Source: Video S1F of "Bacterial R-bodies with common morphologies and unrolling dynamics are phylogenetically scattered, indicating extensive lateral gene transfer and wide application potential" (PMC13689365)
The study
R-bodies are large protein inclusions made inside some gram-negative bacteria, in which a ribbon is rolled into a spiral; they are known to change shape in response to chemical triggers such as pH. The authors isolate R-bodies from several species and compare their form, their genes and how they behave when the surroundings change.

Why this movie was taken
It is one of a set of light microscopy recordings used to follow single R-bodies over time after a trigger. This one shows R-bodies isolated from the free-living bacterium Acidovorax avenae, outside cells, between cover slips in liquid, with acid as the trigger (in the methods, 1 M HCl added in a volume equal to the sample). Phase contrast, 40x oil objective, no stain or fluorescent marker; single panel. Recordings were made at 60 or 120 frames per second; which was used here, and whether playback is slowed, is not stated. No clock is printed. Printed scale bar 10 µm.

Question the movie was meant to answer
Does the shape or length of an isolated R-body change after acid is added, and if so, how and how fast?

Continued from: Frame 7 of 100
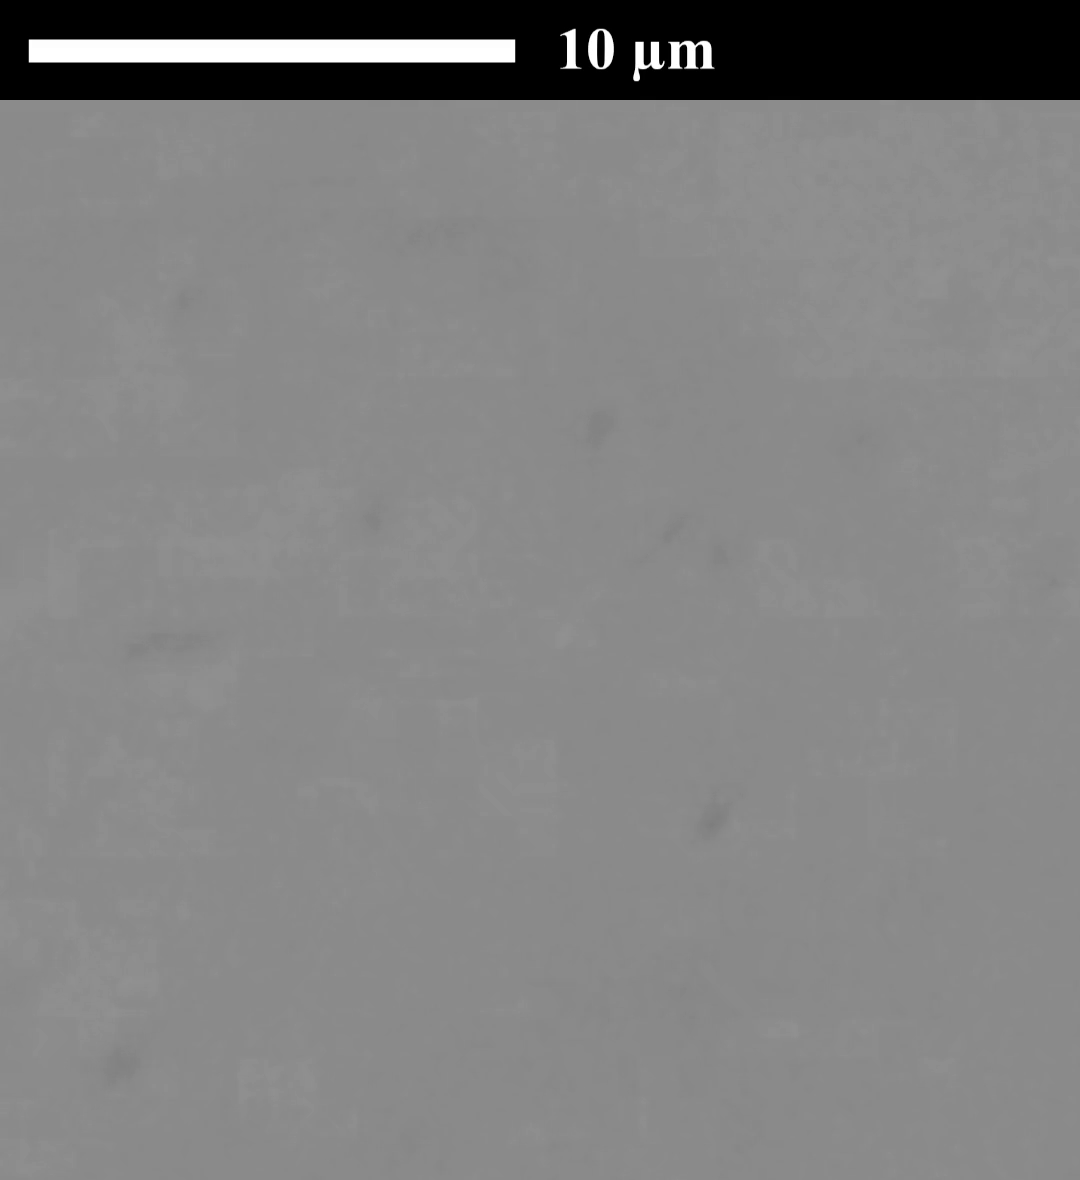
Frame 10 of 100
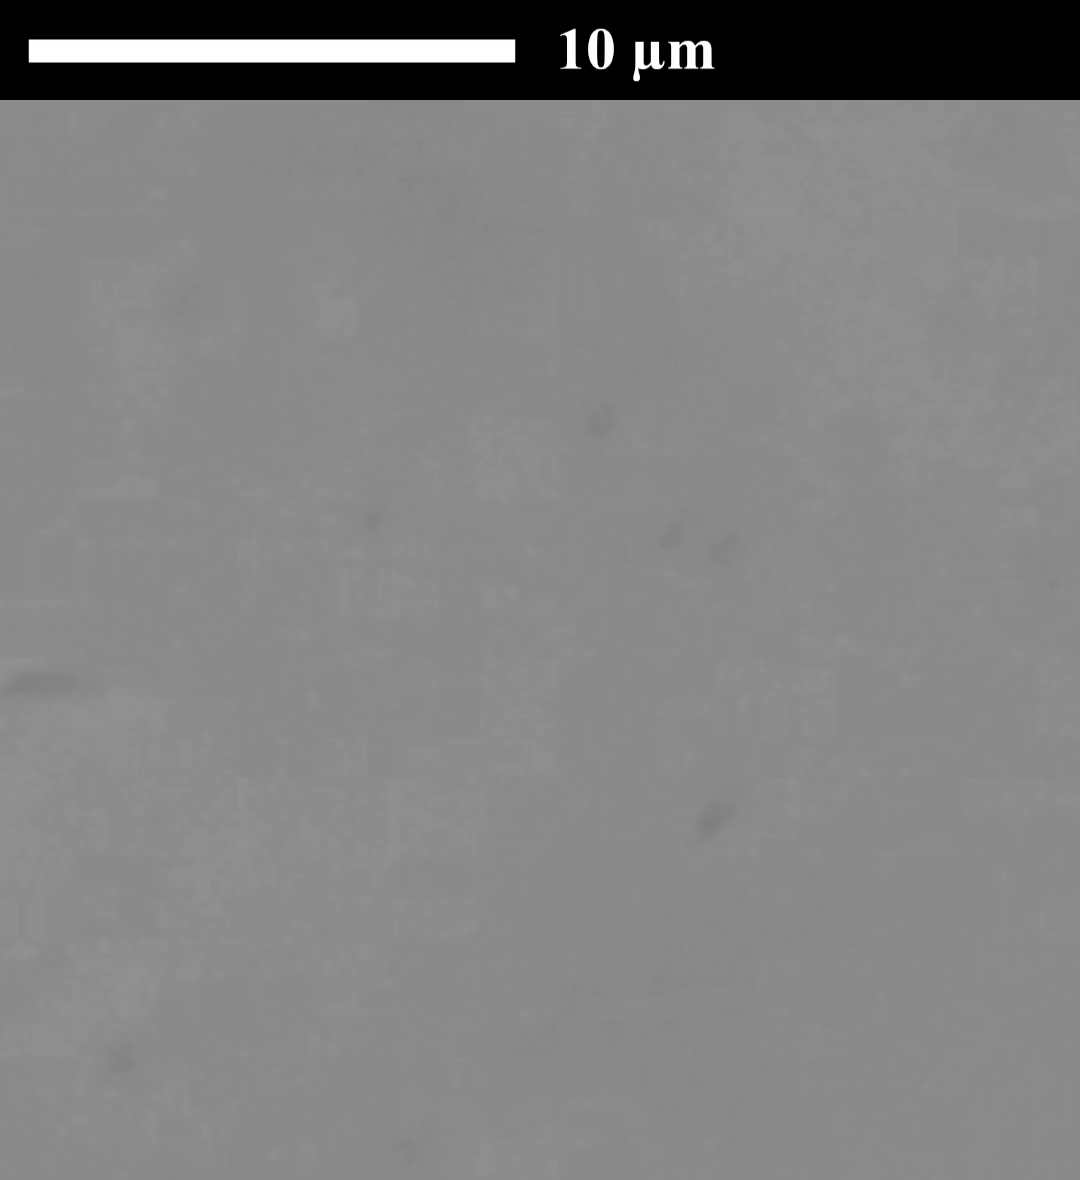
Flow carries the last large R-body candidate to the edge of the field, still without a clear response to acid. It moves about 0.9 µm per frame, slightly faster than before. It first looks shorter, about 1.4–1.7 µm, and arched with both ends trailing toward one side, then darker, straighter and about 2 µm long. Because its leading end now meets the edge, that last length is a minimum, but it only returns to the earlier range and shows no net extension.

The arch lasts two frames and resembles the one I attributed to tilt, focus or poor contrast, so that explanation now looks less secure. The body may really be curved, or a flexible piece of ribbon, and rotation would show or hide the curve.

The faint tail near the central pair is gone, which argues against it being an unwinding ribbon. The stationary bodies stay compact, though some have faded almost to background.

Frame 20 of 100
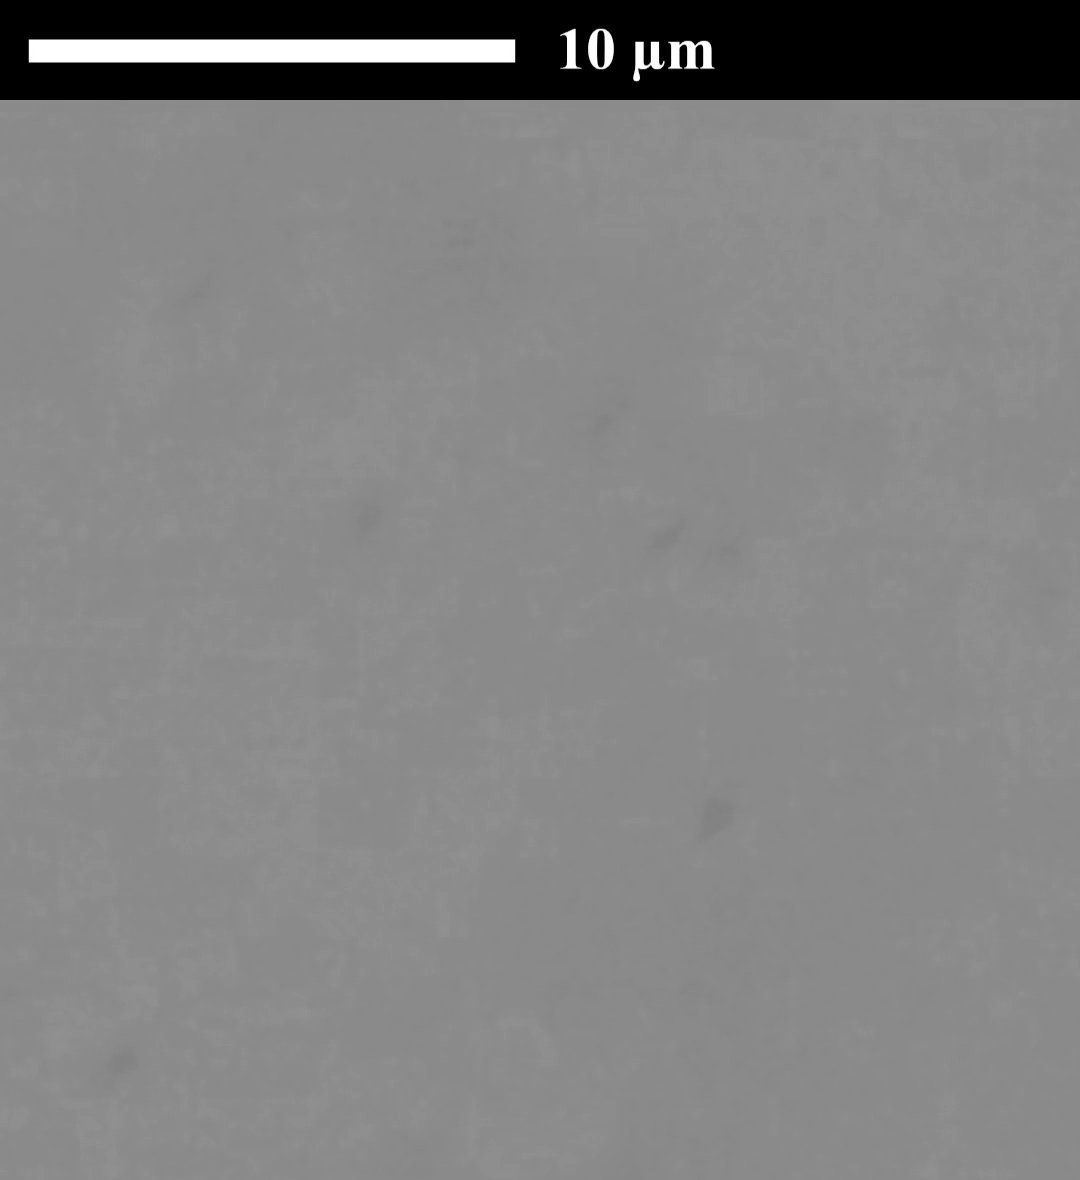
Flow carries the last mobile R-body candidate out of the field. Only its trailing end is left two frames on, now slanted again rather than flat, so it kept turning until it left. Its shrinking visible length is therefore not contraction, and it was lost without any clear acid response. Flow probably has not stopped: a very faint, out-of-focus body seems to cross the downstream part of the field over about frames 18–20, at roughly 1.5–2 µm per frame, though it is barely above background.

The remaining small bodies stay compact and in place, including both members of the central pair. The ones that had faded are visible again, and their outlines vary no more than the frame-to-frame flicker, so they had not detached or unrolled. They show no detectable Brownian jiggle either, and nearly all keep the same slant. Separately settled R-bodies would probably lie at varied angles, so marks in the optics or on the glass now seem at least as likely as stuck R-bodies. If so, their lack of change says nothing about acid, and the field may currently hold no R-body that could answer the question.

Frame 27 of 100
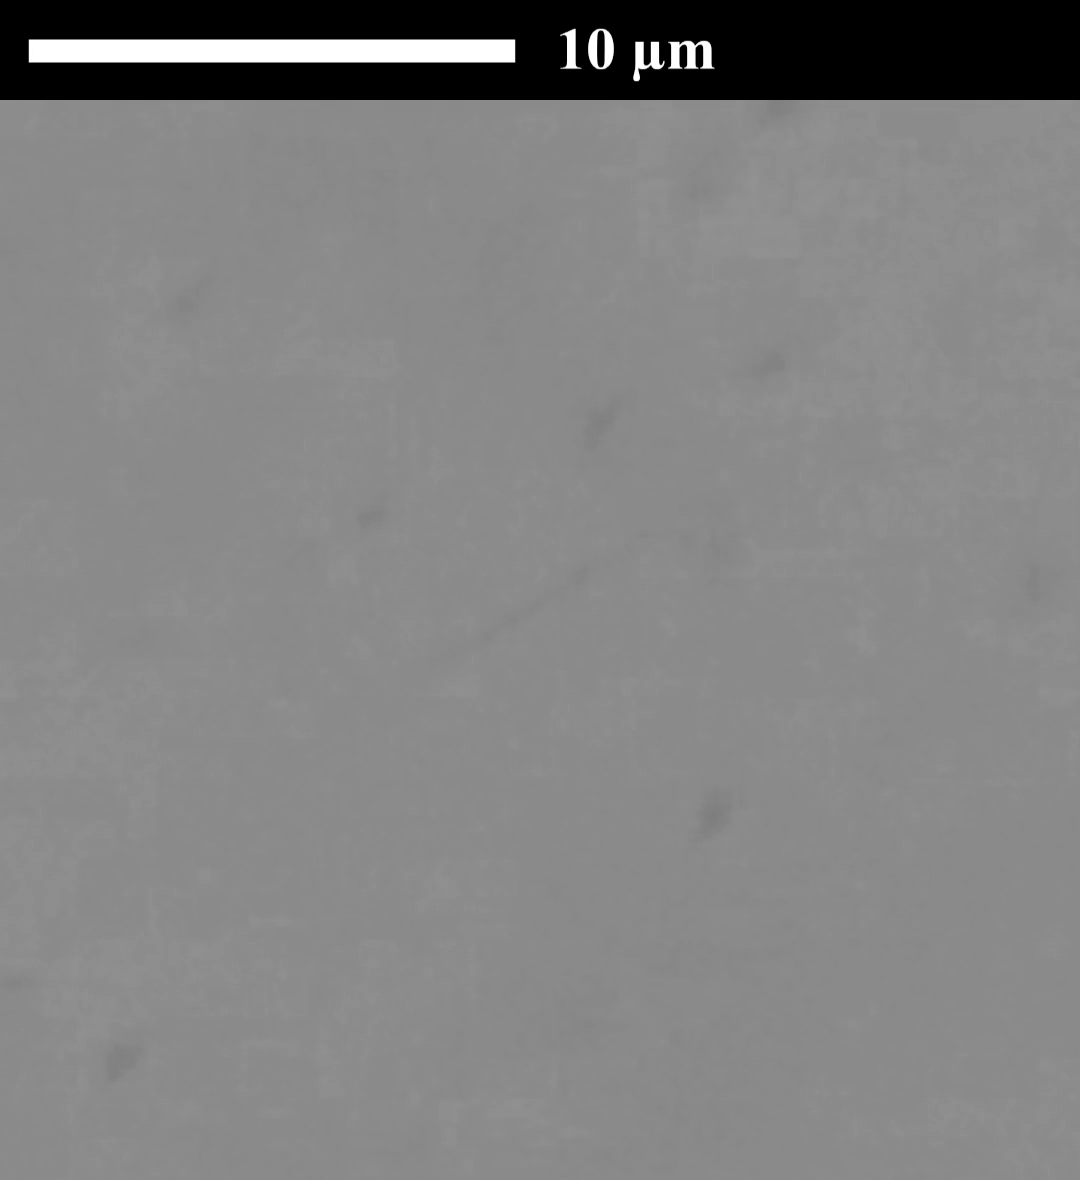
One R-body now appears to open out. The left member of the central pair is still compact at frame 20, shows a short tail by frames 22–23, and then fades as a thin, straight strand runs downstream from its position. The strand's tip lies about 3 µm from the body's site at frame 24, 5 µm at frame 25 and 6–6.5 µm at frame 26; it is too faint to place exactly now. The upstream end stays within about 1 µm of the site, so the strand lengthens rather than slides. The other stationary bodies keep their contrast while this one fades, so loss of focus does not explain it. A stuck roll paying out its ribbon or telescoping into a tube, as in *Caedibacter*, would look like this. No supercoil is resolved, so ribbon and tube cannot be told apart.

New bodies enter with the flow from frame 22, just as opening begins, one moving at about 1.3–1.6 µm per frame. The tip advances at a similar 1.5–2 µm per frame and nearly along the same path. Flow may therefore be aligning or drawing out the strand; that it also brought the acid is a guess.

My suggestion that the stationary bodies were only optical marks is wrong for at least this one. Its other clear stationary neighbours stay compact.

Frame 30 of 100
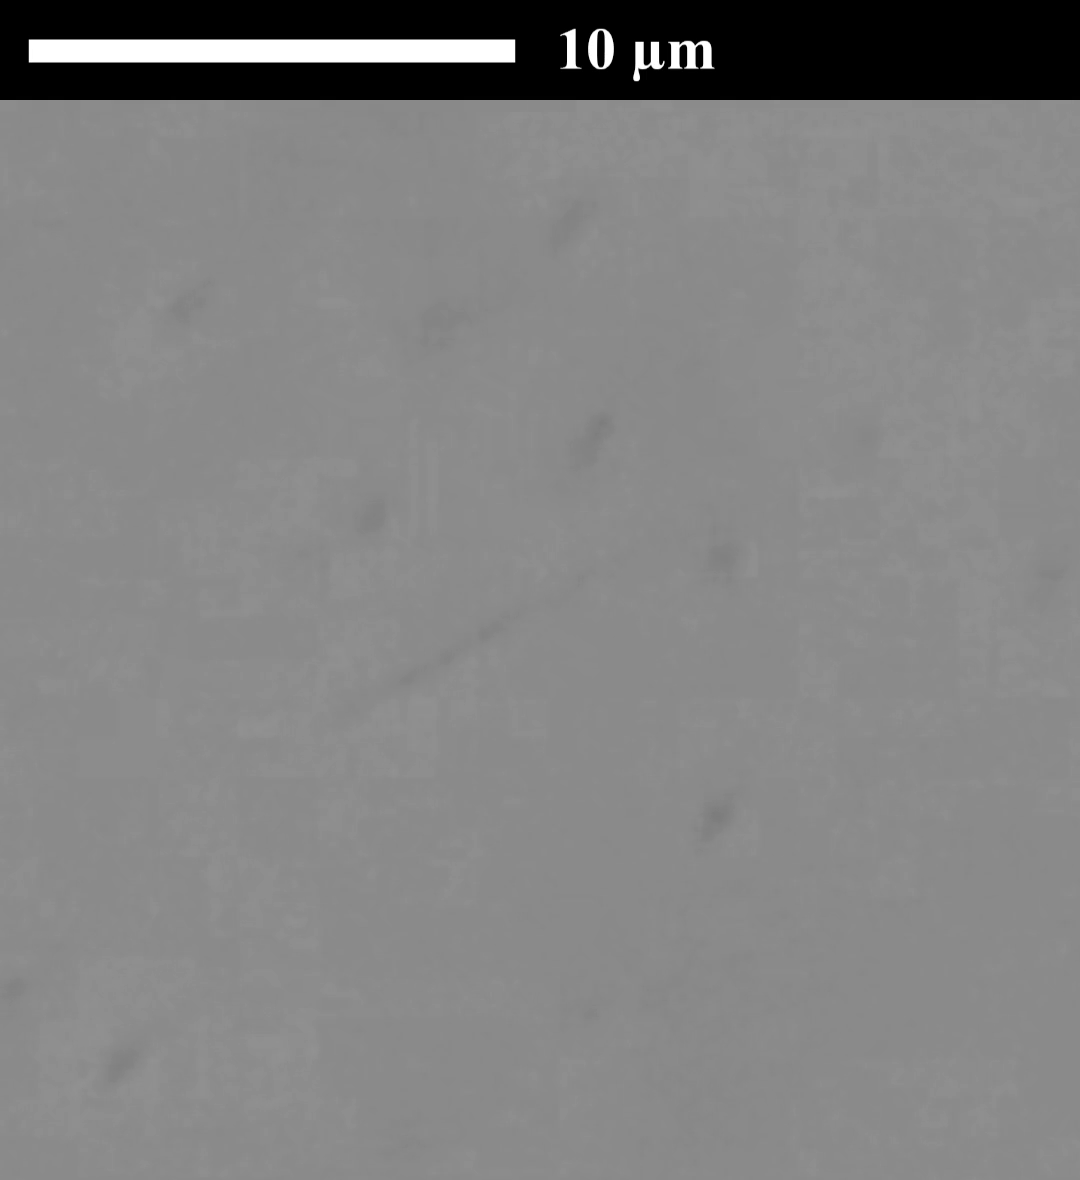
The opening R-body reaches its full downstream reach: the strand's tip is 7–8 µm from the left body's site at frame 28 and about 8 µm at frame 30, with no clear advance after that. About 7–8 µm of it can be traced. Its upstream part is fainter than the rest but still begins within about 1 µm of the original site. A detached filament drifting with the liquid would by now have carried that end several micrometres downstream, so a roll fixed there that has paid out its ribbon fits better than passive drift. The compact body has not returned in its place, as it should if the roll were only hidden. Counting from frame 22, the opening took about six to eight frames. The strand is straight and thin, with no visible recoil, and its outer half is the darkest, perhaps because it lies nearer focus.

Flow persists: two blurred compact bodies move nearly parallel to the strand at about 1.6 and 2 µm per frame, so flow could have helped to draw the ribbon out. Neither body visibly unrolls. A third reaches a stationary neighbour and then cannot be separated from it; the brief elongation is overlap, not extension. The right member of the central pair is clear, still compact.

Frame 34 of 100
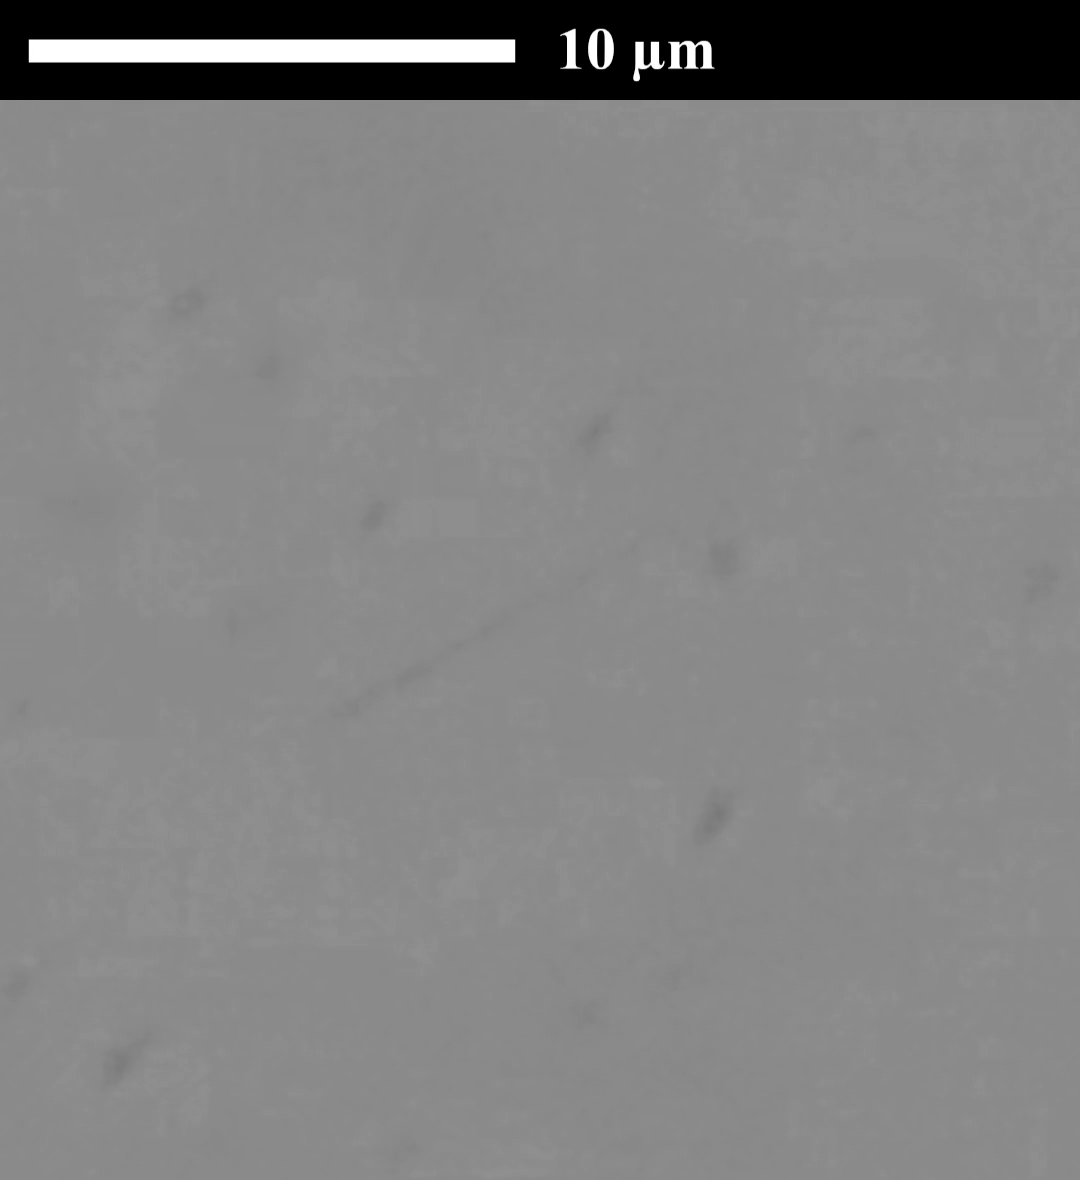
The opened R-body is now held in place and no longer extends. Its tip stays about 8 µm from the left body's original site and shifts by no more than about 0.3 µm over four frames, which is within the uncertainty of so faint an end. Flow has not stopped: two blurred bodies continue nearly parallel to the strand at roughly 1.6–2.2 µm per frame. A freely drifting filament should have moved on too, even if more slowly near the glass, so this supports a strand tethered at its source.

A ribbon anchored there and fully paid out would stop like this; a strand that has stuck to the glass along its length would too. Its straightness could reflect a stiff tube or a ribbon pulled taut by flow. The far end is slightly clearer, probably because of focus, since the stationary bodies are also becoming a little darker, and nothing has recoiled. Neither drifting body visibly unrolls before fading or moving on, and the other stationary bodies stay compact, so any response remains confined to one candidate.

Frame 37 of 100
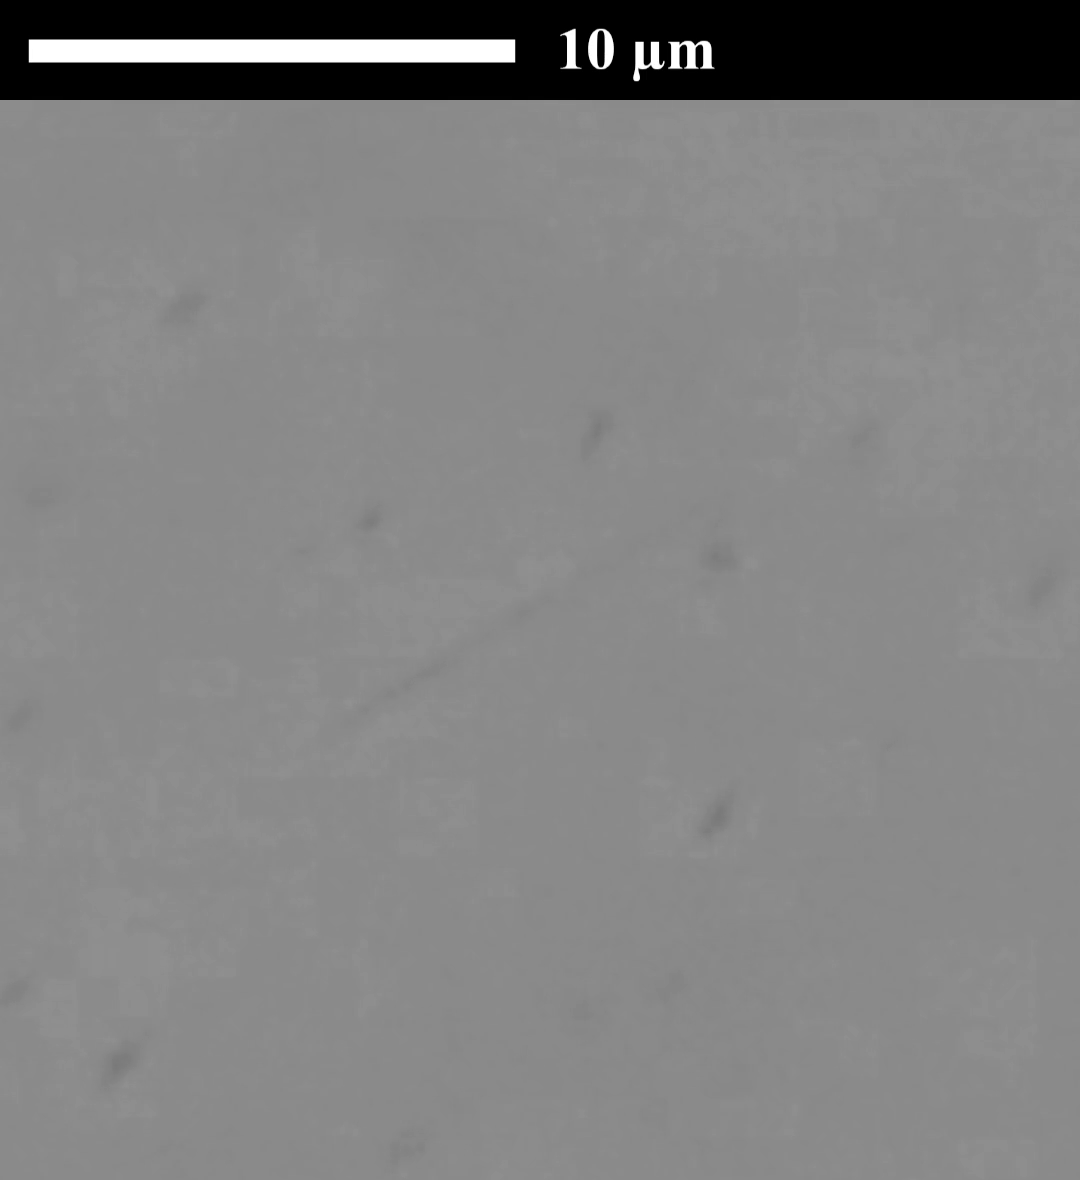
The opened R-body remains held at full reach. Its tip stays about 8.2 µm downstream of the left body's original site, within about 0.2 µm of its earlier distance, while drifting material, including one compact blurred body, still passes nearly parallel to it at roughly 1.5–2 µm per frame. The strand turns by about 1° so that its tip swings sideways by 0.1–0.2 µm, which suggests the tip is not glued to the glass.

A very faint mark also shows about 1 µm upstream of the original site, so the whole structure could be about 9 µm long, but the piece between is barely traceable. Renewed growth is unlikely, because the other stationary bodies are darkening at the same time and previously invisible ones are appearing: focus is probably shifting and revealing what was already there. The strand's line runs straight through the left body's old position, which still supports that body as the source, though its anchor may lie a little farther upstream. The strand stays straight, with no clear recoil, and the right central body remains compact, as do the other clear stationary bodies.

